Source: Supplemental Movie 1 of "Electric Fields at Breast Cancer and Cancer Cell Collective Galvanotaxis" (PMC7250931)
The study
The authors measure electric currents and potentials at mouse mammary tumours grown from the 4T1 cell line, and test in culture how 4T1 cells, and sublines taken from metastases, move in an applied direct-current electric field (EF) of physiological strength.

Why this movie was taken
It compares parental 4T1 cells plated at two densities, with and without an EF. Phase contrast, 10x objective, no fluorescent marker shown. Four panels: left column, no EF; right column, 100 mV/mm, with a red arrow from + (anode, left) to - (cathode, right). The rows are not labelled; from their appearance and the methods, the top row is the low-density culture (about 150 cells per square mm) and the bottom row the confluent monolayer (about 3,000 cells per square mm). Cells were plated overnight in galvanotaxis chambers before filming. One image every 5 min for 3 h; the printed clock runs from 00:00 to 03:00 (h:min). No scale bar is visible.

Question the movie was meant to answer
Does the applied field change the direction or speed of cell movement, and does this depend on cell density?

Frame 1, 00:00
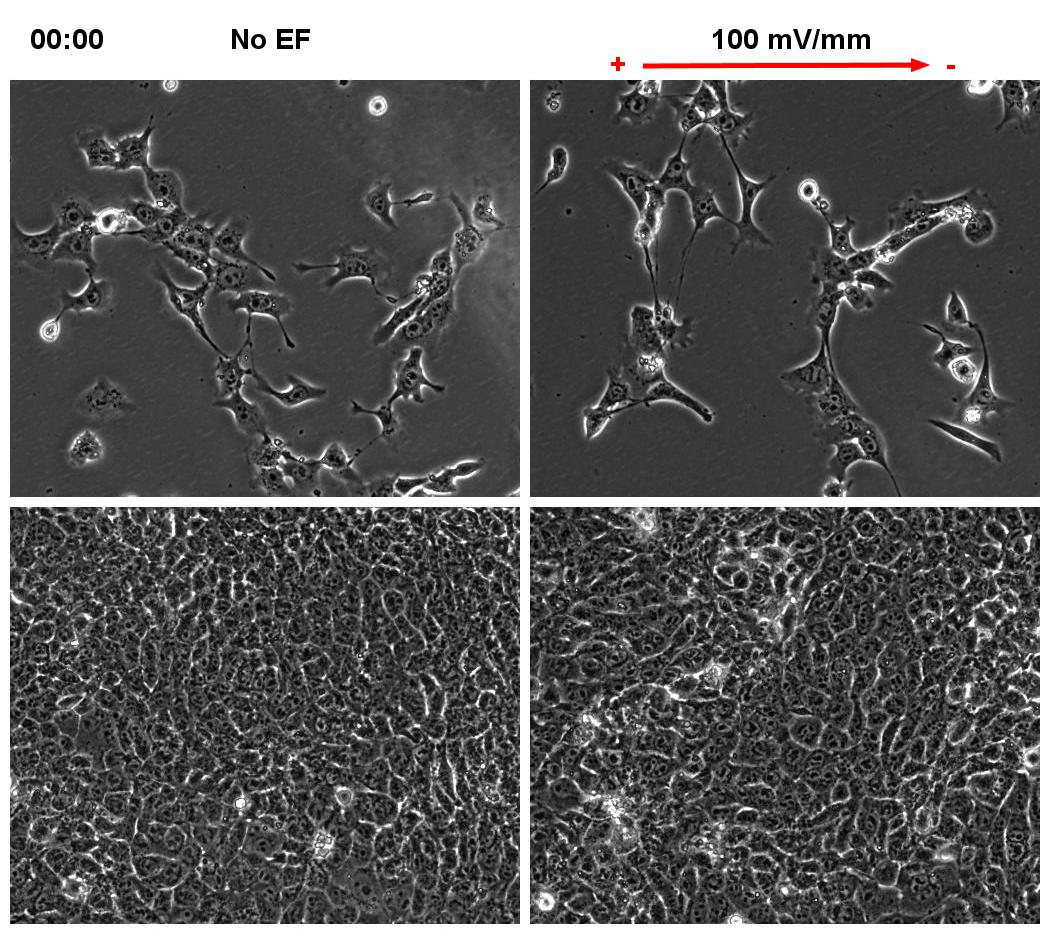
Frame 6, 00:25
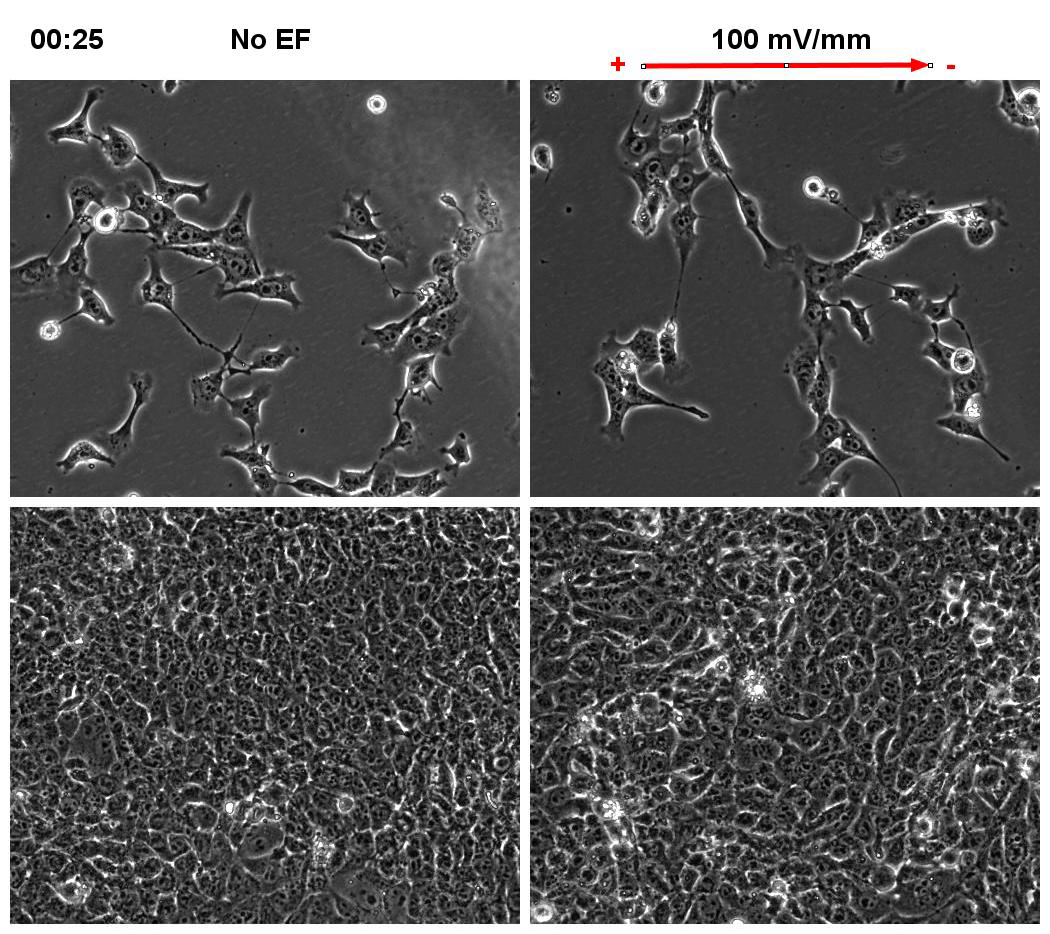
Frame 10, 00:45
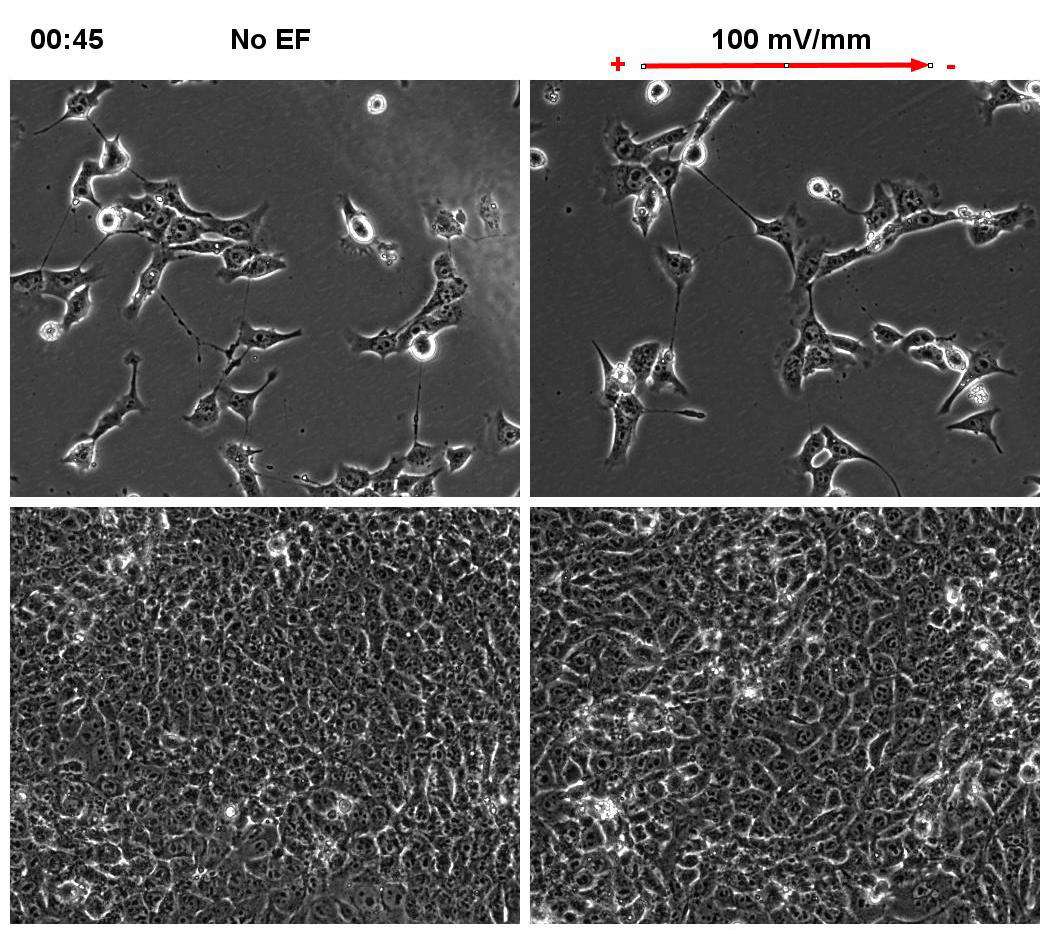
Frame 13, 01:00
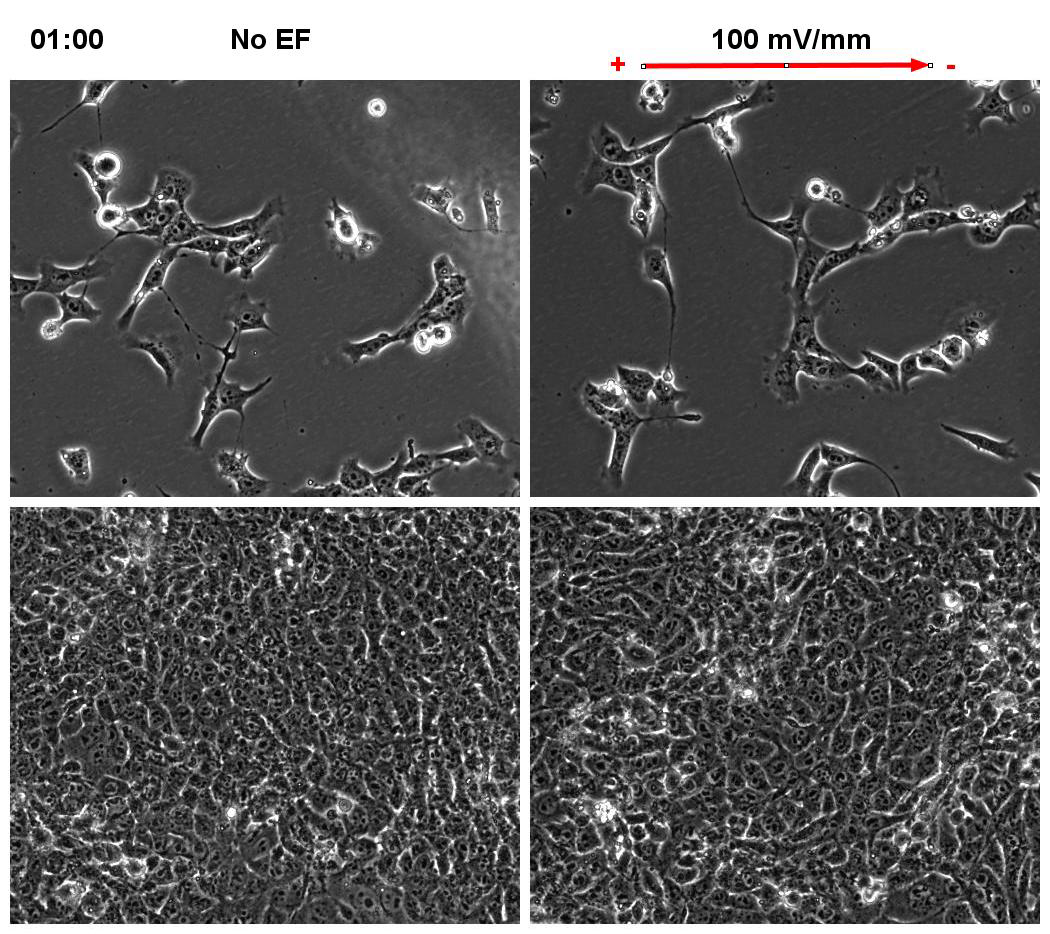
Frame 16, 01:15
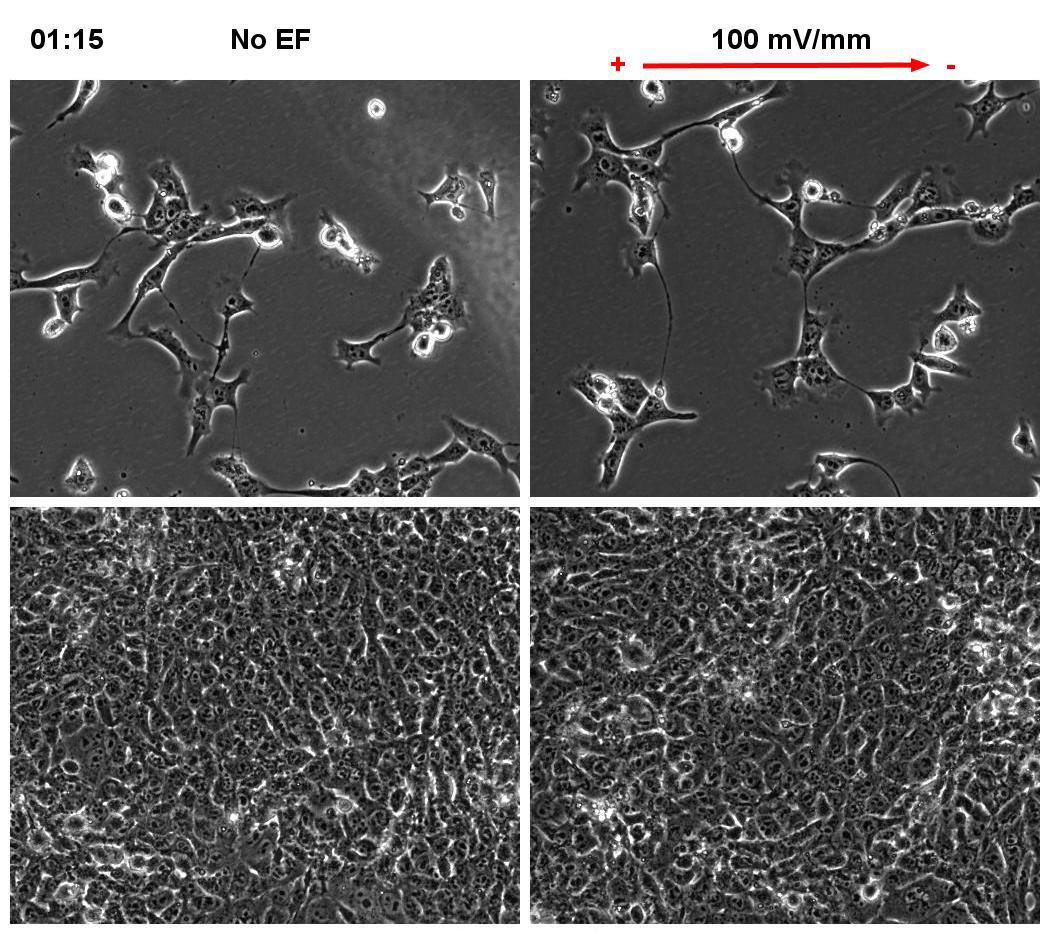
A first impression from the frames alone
Touching neighbours is not enough: small joined groups of 4T1 cells stay unsteered in the field that moves the sheet. Seen: many sparse cells are not single. They sit in chains and clusters of several touching cells, yet these groups bunch, split and rejoin without a shared anodal advance. Inference: if contact alone let cells pool the cue, these clusters should lean anodally at least slightly. The switch may need a minimum group size, two-dimensional confinement, stronger junctions, suppressed free-edge protrusions, or the different current path under and between packed cells. This narrows the simple adhesion explanation.

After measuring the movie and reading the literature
Large joined cell network misses the sheet's steering
Most of the "isolated" breast cancer cells in this movie are in fact joined; in the one field view their one or two large chains do not drift toward the positive electrode as a packed sheet does, but the few 3-8-cell clumps leave open whether small groups are steered.

First, what the claim needs and does not have: replicate sparse dishes, islands of graded size, and junction staining. None can be run on this single movie. The test that can be run, drift by group size against the no-field control, supports the claim only for the pooled, mostly large, network. Components of 3-8 cells lean anodally by -27 px in 3 h, as much as the sheet; control components lean -17 px, and the difference (-9.5, CI -38 to 19) is unresolved. Hand-linked nuclei go anodally in 41 of 65 hourly steps: 19 of 25, then 16 of 23, then 6 of 17. Incomplete automatic tracks even put 6 of 6 groups anodal, though too many failed to be trusted. So "small joined groups stay unsteered" is not shown.

What is seen: contact is common. About 89% of cell area in the sparse field panel lies in multi-cell components, although the paper plots the condition as "cells in isolation". With one block matcher for all panels, the sheet drifts -31 px with field and 0.4 px without, and 99 of 99 sheet patches move anodally. An injected shift of that size is recovered; there is no horizontal stage drift. Joined sparse cells together drift -2 px, with 42 of 74 tiles anodal, against 35 of 63 without field. A sheet-sized difference is unlikely (bootstrap share 0.002-0.005); half that size is not excluded (0.08-0.12). Components above eight cells show no anodal lean (31 of 64 tiles), but they are only about 1.3 per frame.

My explanation, about 55%: loose contacts, free edges and frequent reversals prevent a persistent common heading. Sparse cells step over three times faster than sheet blocks, so a weak bias is easily hidden. Cause is untested: junction strength, confinement, minimum size and current path cannot be separated. The main rival, about 35%, is a partial response too weak for one field view.

The paper reports the low-density null at three field strengths and in five cell populations, with speeds in Fig 5, never by contact or group size; its 200 mV/mm low-density bars lean slightly anodal. Nearest known is the same group's account of group size-dependent electrotaxis in MDCK cells, with a model in which accuracy grows with size. What is left as new is small: a caution about the word "isolation", and one loosely joined 4T1 network without sheet-like drift. Graded islands, from 2 to several hundred cells, would decide it.

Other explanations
1. Partial steering, too weak for one field view (about 35%). For: 3-8-cell class -27 px/3 h; 19 of 25 nuclei anodal in hour 1; half the sheet's drift is not excluded (share 0.08-0.12). Against: the no-field 3-8 class leans -17; the lean reverses by hour 3 (6 of 17), while the sheet ramps up over about 45 min and then stays strong.
2. Minimum group size (not separable here; overlaps with the above). For: group size-dependent electrotaxis is known in MDCK. Against: the largest sparse components show the least anodal drift, but these are one or two open chains, not islands.
3. Different local field or current path in the packed sheet: untestable here; fields are nominal.
4. Field off or weaker in the low-density recording (about 5%). Against: voltage was checked every 30 min and the paper's null comes from three experiments.
5. Drift, focus or splice artefact (<3%). Against: static dust, no horizontal shift, injected-shift control.

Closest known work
Nearest opened: PMC4994501, review by the same group: "group of size-dependent directional migratory response" in electrotaxis; MDCK II sheet steered at 200 mV/mm, isolated cells not. Its primary paper (CMLS 2012;69:2779) was not found in the search and not opened. Same: density switch and the idea of group size. LEFT AS NEW: only that in 4T1 the "isolated" condition is largely joined cells, and that one loosely joined network lacks sheet-sized drift.
PMC12193095 (opened): states that MDCK accuracy rises with group size and depends on adhesion; model in which groups gain with size. Differs: theory.
PMC12044391 (opened): corneal cells at low density, clusters slightly larger in the field. Differs: these cells electrotax at low density.
PMC9582662 (opened): osteoblast model, directionality rises with cell density.
PMC7250931 (source, opened): same cells, null not split by contact.
PMC8307614 (search abstract only): high adhesion resists electrotactic control in skin sheets, so adhesion does not always help.
PMC13485133 (opened for group-size terms, no match).

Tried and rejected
Automatic nucleus tracking over 3 h: 6 of 6 groups in the field anodal (-35 +/- 7 px/3 h scaled) against 4 of 7 left in control (-2 +/- 12). This goes against my reading. I do not rely on it, because many tracks failed within a few frames, lost cells were mostly fast, and short tracks were scaled up; overlays sat off their cells. Hand-linking hour by hour gives -8 px in 3 h with 41 of 65 steps anodal. An early anodal pulse (hour 1, group CI -22 to -4) is not clearly different from control hour 1 (-14 to 6) and comes while the sheet response is weakest, so it is left unresolved. Micrometre scale was not used (no scale bar). Centroids of whole components were not used, because components merge and split. 1-2-cell class: field -21.5, control -41.8, too noisy. Not possible here: replicates, graded islands, junction staining, field reversal.

